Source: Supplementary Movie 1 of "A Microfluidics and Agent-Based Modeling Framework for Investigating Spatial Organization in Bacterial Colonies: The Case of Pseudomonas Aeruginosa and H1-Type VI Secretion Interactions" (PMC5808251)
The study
The authors grow two Pseudomonas aeruginosa PAO1 mutants together in small silicon wells and compare their growth with an agent-based computer model. The H1-Type VI secretion system (T6SS) injects toxins into neighbouring bacteria on contact.

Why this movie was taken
It shows experimental co-growth in the microwell device. T6SS+ cells (ΔretS, toxin-producing) express GFP (green); T6SS- cells (ΔretS/Δtse/i1-6, susceptible) express mCherry (red). Overlap of the two colours appears yellow. Strains were mixed 1:2 (GFP:mCherry), left 1 h to attach, then sealed in the wells under nutrient agarose. The view is a 10 by 10 array of round wells, 5 µm deep. Fluorescence images in these experiments were taken every 30 min over 24 h; the movie has no clock, and its exact frame timing and time span are not stated. There is no scale bar, and the diameter of these wells is not given.

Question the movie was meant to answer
How do the green and red signals in and around each well change over time when the two strains grow together?

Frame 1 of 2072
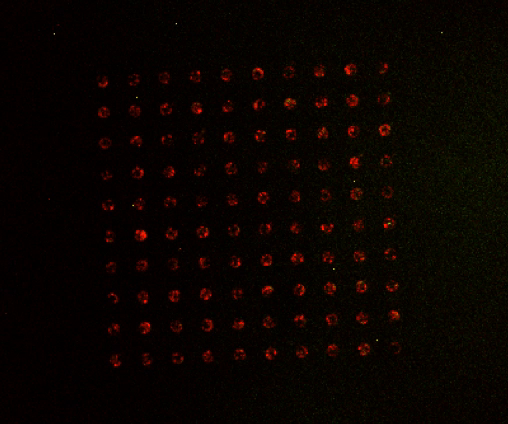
Each well holds a small, crowded community of two *Pseudomonas aeruginosa* strains competing for space and nutrients, which diffuse in from the agarose lid. Both lack RetS, a brake on the Gac/Rsm pathway, and other work shows that its loss turns up the H1-T6SS and matrix production, favouring sessile, contact-rich growth. The GFP attackers fire a contractile, spear-like machine that delivers Tse toxins into touching cells, and they protect themselves with matching Tsi immunity proteins. The mCherry strain lacks Tse1-6 and their immunity partners, so it should be vulnerable wherever the strains touch. Killing is therefore limited to contacts between strains, and the test is whether it outweighs ordinary growth and the attackers' minority start.

At this point the wells appear seeded but not filled: mCherry cells sit in separate patches, often around the well margin with a dark centre, and patch number and brightness vary between wells, as expected from chance attachment. Susceptible cells dominate the signal. GFP is faint, with overlap in only a few wells, which fits the 1:2 inoculum but may also reflect dim GFP or display scaling; uneven GFP-channel background beside the array makes weak signal there unreliable. The surface between wells is nearly free of bacterial signal, and no killing can be inferred yet.

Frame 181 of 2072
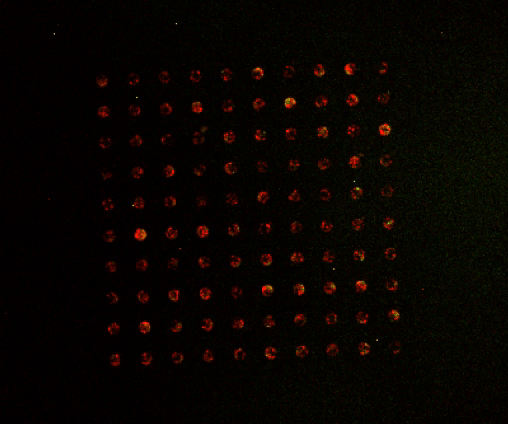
The GFP attackers are becoming detectable within the mixed communities, most likely because the few that attached have begun to divide, although more GFP per cell would look the same. The gain is local: GFP now overlaps mCherry strongly in a minority of wells, including some that already showed a trace of it, while many others still look almost purely mCherry. Chance founding probably explains this, since a well that received more attackers, or attackers that began growing sooner, would show GFP earlier. Overlap probably means that both strains share a pixel or lie stacked within the 5 µm depth, so it marks where contact is possible, not where killing occurs.

Susceptible cells persist as patches in nearly every well. Some wells dim slightly, but not consistently where GFP rises, so T6SS killing is not yet evident. Beside two wells, faint mixed patches now extend past the rim, suggesting that a few cells are growing under the agarose outside the wells.

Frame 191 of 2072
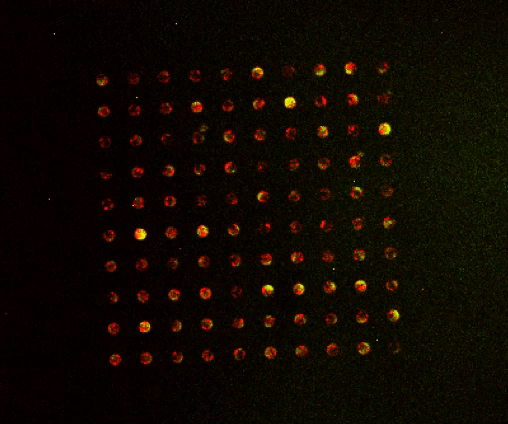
The GFP attackers are now expanding as local clusters, most likely by division of cells that attached together: daughters of poorly moving, matrix-rich cells stay beside their parents. GFP overlap has strengthened into compact crescents or sectors in many wells, and in a few it nearly fills the disc. The strongest wells are largely those that already had GFP at the previous time, which supports the chance-founding idea, while sparsely seeded wells remain mostly mCherry. Background GFP rises too, so brighter display or exposure probably exaggerates the gain, but the filling of formerly patchy wells points to real growth.

Susceptible cells are not clearly being cleared. They keep distinct patches beside the attackers, and the sectors still carry mCherry signal, consistent with stacked or finely mixed strains, although GFP bleed-through could contribute. Growth so far outpaces any visible killing. The two patches outside the rims persist and look slightly clearer, supporting slow growth beneath the agarose.

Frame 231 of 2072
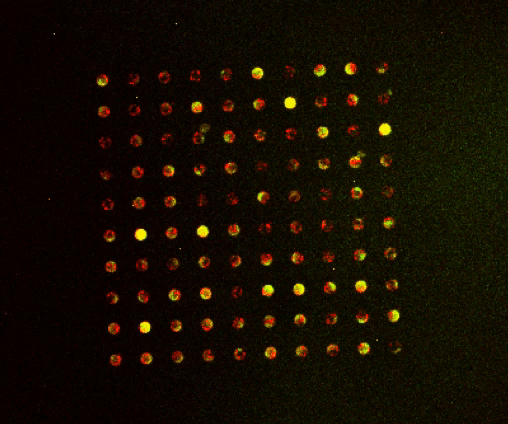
The communities founded with the most GFP attackers are now growing to fill their wells, while sparsely seeded ones lag. Five or so that held bright sectors or patchy discs have become nearly uniform, saturated discs of overlapping GFP and mCherry, and many others have broader, brighter GFP crescents. Compounding division would widen early differences this way: each cluster adds daughters at its edge until it meets the wall. Background in both channels rises by about 40%, and mCherry brightens slightly even in wells almost without GFP, so exposure or display probably adds to the gain. Well GFP about doubles in the same single step, though, so growth most likely supplies the rest; more GFP per cell could contribute.

Susceptible patches in the filled wells have merged into the overlap rather than vanished. This fits mixed or stacked growth of both strains, but it does not rule out killing, because saturation hides their ratio and dead cells can keep some mCherry for a while. Elsewhere, mCherry patches survive right beside attacker sectors, and several wells remain patchy with dark centres. Just outside a few rims, small mixed patches persist, with GFP a little clearer, consistent with slow growth under the agarose.

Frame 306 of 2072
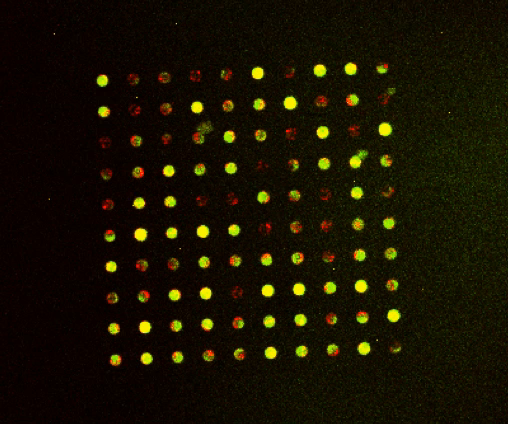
The GFP attackers are now taking over much of the array: clusters that were crescents or sectors have divided across their wells, and about a quarter of the communities are near-uniform, saturated discs. Background barely changes, so this is mostly real growth. Many part-filled sectors have turned from mixed signal to GFP-dominant, with mCherry confined to patches at their edges. That fits attackers overgrowing susceptible cells, with contact killing possibly helping to clear space.

Wells with almost no GFP argue against crediting killing alone: their mCherry patches stay sparse, and some dim slightly, with few attackers visible. Susceptible cells there are probably growing slowly, or are too dim or bleached to show growth.

Sectors pass through GFP-dominant before saturating in both channels, so GFP bleed-through may explain some overlap; I would now lean less on my earlier reading of it as mixed growth. Outside three rims, patches enlarge or become more GFP-rich, supporting attacker growth under the agarose.

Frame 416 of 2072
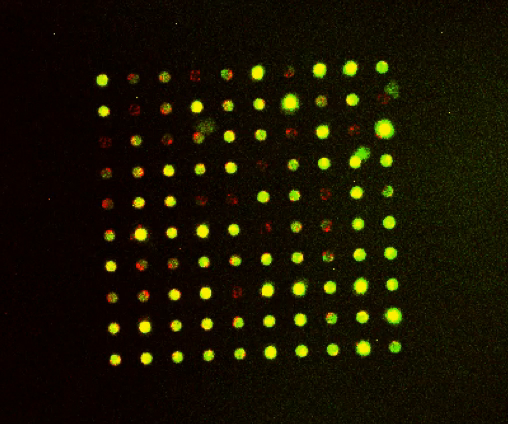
The attackers have outgrown the most crowded wells and are probably being pushed out between the silicon surface and the agarose. About ten of the brightest communities gain GFP-dominant fringes past their rims. Glare from saturated wells could add to this, but several fringes are uneven, favouring growing cells. A little mCherry at two of these edges suggests that some susceptible cells spill out too. The earlier patches outside three rims also spread, the two on the right becoming strongly GFP-rich.

Inside slower wells, attackers now occupy ground that mCherry patches held. Several mixed wells along the right edge become nearly uniform GFP, losing distinct mCherry patches. Local loss beside attackers is what contact killing predicts, but overgrowth or masking by bright GFP would look similar. Wells almost without GFP keep sparse, dim mCherry and never fill, so susceptible cells seem to grow poorly, or too dimly to see, even without visible attackers. Killing alone therefore cannot explain the attackers' lead.

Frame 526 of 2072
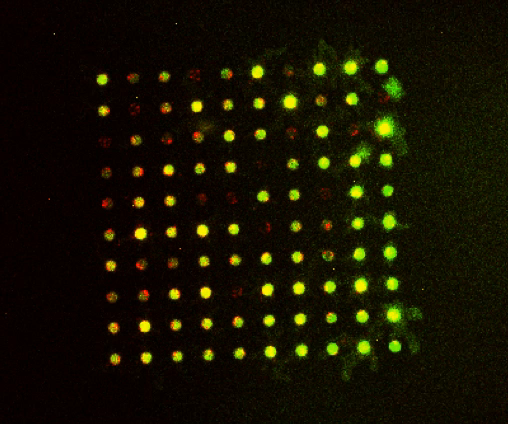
The attackers first pile up further at their rims, then break loose and spread between the wells. Fringes around about a dozen wells thicken, turn ragged one image later, and finally send irregular, dim fingers of GFP beyond the array, mainly along its right, top and bottom edges. As fingers appear, several dense halos shrink, and the outside patch in the fourth row thins with faint GFP nearby, which suggests cells are redistributing as well as dividing. In other *P. aeruginosa* work, pilus-driven twitching makes leading rafts between a gel and a solid surface (PMC5253354), but ΔretS cells are known for a sessile lifestyle (PMC8619066), so growth pressure or flow in a thin liquid film is also plausible. Fingers emerge on several sides within one image step, which could mean the agarose seal loosened.

The fingers are GFP-dominant. Their mCherry-channel signal is a little under half the GFP gain, similar to the rim fringes, which fits bleed-through from attackers, though a few susceptible cells could be carried along. One patchy well at the right edge fills with GFP, while the communities almost without GFP lose nearly a third of their mCherry, one almost all of it. With no attackers visible there, bleaching or cell loss seems likelier than contact killing.

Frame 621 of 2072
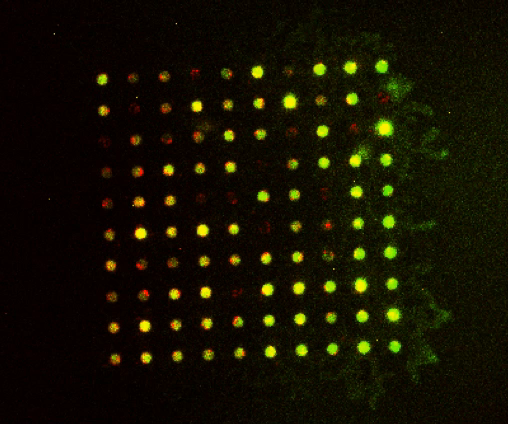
The attackers are now migrating away from the array more than piling up around it. Their GFP fingers advance past the right, top and bottom edges, reaching about one and a half well spacings beyond the right edge, while the halo beside the densest right-edge well in the third row thins and separate wisps appear farther out, one ending in a brighter tip. Growth pressure alone should leave a continuous, dense trail, so I now favour cell movement or liquid flow. Dense tips with thin trails resemble twitching rafts in other *P. aeruginosa* work, but motility is not shown here. Outward spread on several sides argues against one directional current, though not against a film spreading from the array. The left side shows no fingers, but weaker GFP sensitivity there could hide them.

Well communities dim by about a tenth in both channels, on the left as much as beside the fingers, so this looks more like bleaching or general decline than emptying by escape. Susceptible patches mostly persist; the mCherry well beneath the upper-right attacker patch survives as that patch spreads and thins, so nearness without clear contact does not clear it.

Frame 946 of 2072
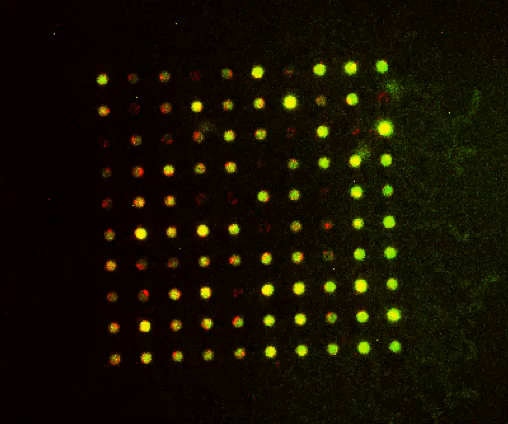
The escaped attackers move outward as a thinning front, while the communities in the wells slowly dim. Past the right edge the front goes from about one and a half to about three well spacings in three image steps, without clear slowing until it nears the field edge, and the GFP fingers break into faint arcs and scattered patches. The ground behind them goes dark, so cells are relocating rather than extending a growing colony. Twitching or swimming in a liquid film could do this, as could fluid carrying loose cells. The widest spread is then one image held for most of the interval, so its stillness does not show cells slowing. At the very end the front lies slightly nearer the array and matches the preceding image, which fits playback stepping back rather than cells returning. The patches beside the wells in the third and fourth rows stay put as they fade, suggesting a more firmly attached population.

Inside the wells, neither strain visibly gains ground. Up to the widest spread, GFP falls by about a tenth and mCherry slightly less, while the wells almost without GFP lose about a fifth of their mCherry, so bleaching or general decline is likely. Susceptible patches persist beside attackers, so any killing is not clearing them. In a T6SS model and in competitions between other species, dead cells at strain boundaries block further attack (PMC7274471), which could apply here, but individual cells cannot be resolved.

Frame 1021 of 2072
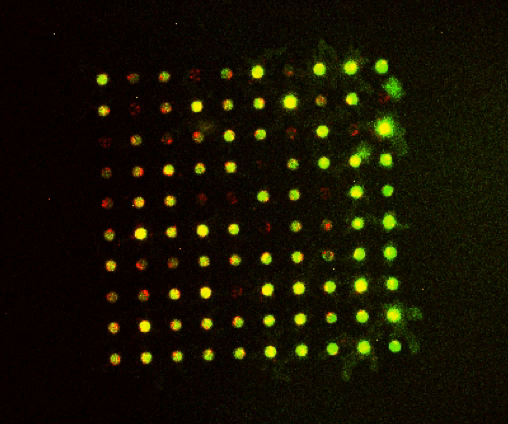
The attackers have not truly returned home: this stretch plays the same spread backwards. GFP arcs far from the array retract into fingers and then rim halos, while the two upper-right patches thicken, each image matching an earlier one in reverse order. Living cells could move inward, but reversing growth, thinning and scatter together, on three sides of the array, is implausible.

Read in true order, the reversed sequence supports relocation from local sources. The sixth-row edge well puts out a short spur that becomes a thin finger and then a detached arc, and the lobe beside the densest third-row well breaks into wisps as its halo thins. Twitching or liquid-film transport still fits, and GFP attackers still dominate the escape.

The slight brightening of sparse mCherry wells is therefore earlier, less faded signal, not susceptible cells recovering. Read forward, they fade while attackers spread outside the array, so the loss does not need attackers arriving inside those wells.

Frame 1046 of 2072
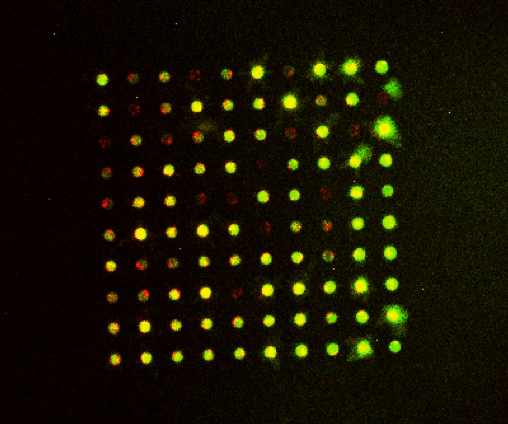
The attackers leave their rim colonies in an abrupt burst. With playback still reversed, true order runs from dense halos to fingers, and the whole change seen here falls within one image step. The ninth-row edge well's thick halo thins and gives two separate GFP lobes, a bottom-row well's ragged skirt becomes two round-tipped fingers, and the sixth-row edge well gains its spur. Halos along the top row thin as loops form outside them.

Thinning at the source while cells appear farther out means relocation. Even in the early growth of these communities, GFP per well typically rose only two- to two-and-a-half-fold per image step, and here the halos lose signal as the fingers appear, so growth alone does not explain the spread. Twitching rafts or liquid-film transport still fit.

Faint mCherry beside the bottom-row well also seems to shift outward, suggesting a few susceptible cells travel too. Communities inside the wells change little, and mCherry patches persist.

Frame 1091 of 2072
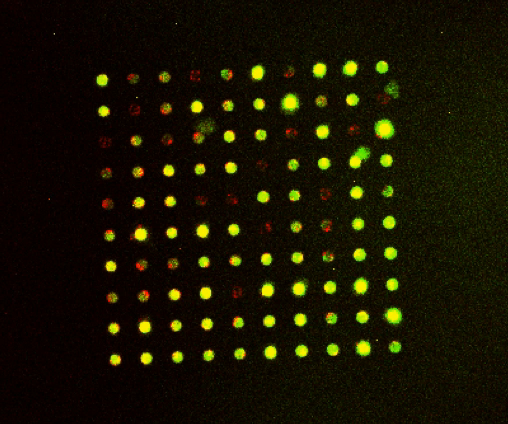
The attackers fill their wells and build up at the rims before they disperse. Playback is still reversed, so in true order this stretch runs from compact rim halos to ragged ones. The patchy GFP in the fifth-row edge well becomes a nearly uniform disc, and the bottom-right corner well also evens out as its mCherry spots fade. The patch outside the upper-right wells grows denser and larger, as continued division would predict. Contact killing could contribute to the mCherry loss, but overgrowth or masking by GFP would look the same.

Dispersal seems to begin at the end of this sequence: halos on the densest edge wells first brighten strongly and then turn uneven, and faint skirts appear around the top and bottom rows. The cells therefore pile up and loosen before they form fingers. Meanwhile the patch above the third-row, fourth well flattens and thins, suggesting its cells also shift.

The sparse mCherry wells dim without visible attackers, again favouring bleaching or loss of cells over T6SS killing.

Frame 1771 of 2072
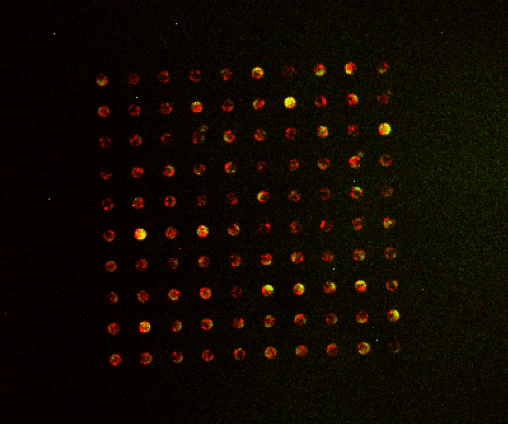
The attackers have not been cleared: playback has run back to an early state. In between, it goes forward once more through the burst to the widest spread and then backwards a second time, so the dispersal seen again here is the same event, not a second wave. Read in true order, from this frame to the previous one, GFP attackers grow from small crescents and specks among more widespread mCherry patches into discs that fill most wells.

Founding numbers largely predict the outcome. The densest third-row and ninth-row edge wells already hold strong GFP here, and both later swell past their rims. The bottom-right corner well is almost empty yet becomes GFP-dominant, so a few undetected attackers may be enough. The small mixed patches outside the third- and fourth-row wells also enlarge, supporting growth under the agarose from early settlers.

Wells that stay almost GFP-free keep or slightly lose their sparse mCherry. The mCherry channel rises strongly mainly where GFP does, which favours GFP bleed-through, although crowded wells could support both strains. Susceptible cells therefore seem to grow poorly on their own, and contact killing remains possible but unproven.

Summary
Two ΔretS strains share each well, drawing nutrients from the agarose. GFP attackers can inject Tse toxins on contact into mCherry cells that lack the matching immunity. The frames cannot resolve injection or cell death, so what they report is growth and territory.

At frame 1, mCherry patches dominate and GFP is faint. Between frames 181 and 231, attackers expand as local crescents, and wells showing GFP earliest fill first. By frames 306–416, attackers dominate many wells and swell past rims. Halos thicken further, then by frame 526 GFP fingers extend beyond the array. They move outward and thin, reaching about three well spacings past the right edge by about frame 733, an image then held to about 941.

From there playback runs backward to rim halos (about frame 1113), forward again to the widest spread (about 1353–1413), then backward to an early state held from about 1749 to the end. Late GFP loss is therefore not biological decline, and the second dispersal is a repeat. The movie contains only about 18 distinct images, held for unequal times, and true times are unknown. Founding numbers, growth and escape explain most of what is visible.

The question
The movie answers this partly. GFP rises from faint specks to fill most wells (frames 1, 231, 416), then spreads around rims and beyond the right, top and bottom edges. Distinct mCherry territory shrinks in many wells, yet patches survive beside attackers, and wells with little GFP keep sparse, fading mCherry. Outside wells, signal is mostly GFP, with small mixed patches near a few. After the wells fill, both signals inside them decline, mean GFP by about a third at the widest spread.

The direction is clear, but amounts are not: early brightening of the background in both channels, saturation, probable GFP bleed-through, possible bleaching and uneven GFP background obscure the ratio. Contact killing is neither shown nor excluded, because no T6SS-inactive control appears. Frames after about 941 replay the sequence and are not independent evidence.

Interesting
1. Attackers escape abruptly. Halos thin as fingers appear farther out, mostly within one image step (frame 1046, read in true order), and the front then advances about two-thirds of a well spacing per image until it nears the field edge. I am fairly sure cells relocate, but unsure how: twitching, swimming or liquid flow under a loosened seal. Test pilA and fliC mutants, with tracer beads and faster imaging.

2. Susceptible communities with little GFP barely expand, then lose about half their mCherry between frame 416 and the widest spread, while background falls by less than a tenth. This could mean a growth cost, weak mCherry, bleaching or cell loss; undetected attackers remain possible. GFP in filled wells fades too, so the fading is not special to susceptible cells. I am confident of the pattern, not the cause. Grow each strain alone, swap the fluorophores, vary light exposure and count live cells.

3. Early GFP largely predicts which wells fill first, yet the nearly empty bottom-right corner well later becomes GFP-dominant. Founder number probably sets timing, while very few attackers may suffice to win. I am moderately sure. Count founders at high magnification, and compare a T6SS-inactive GFP strain to separate killing from growth.

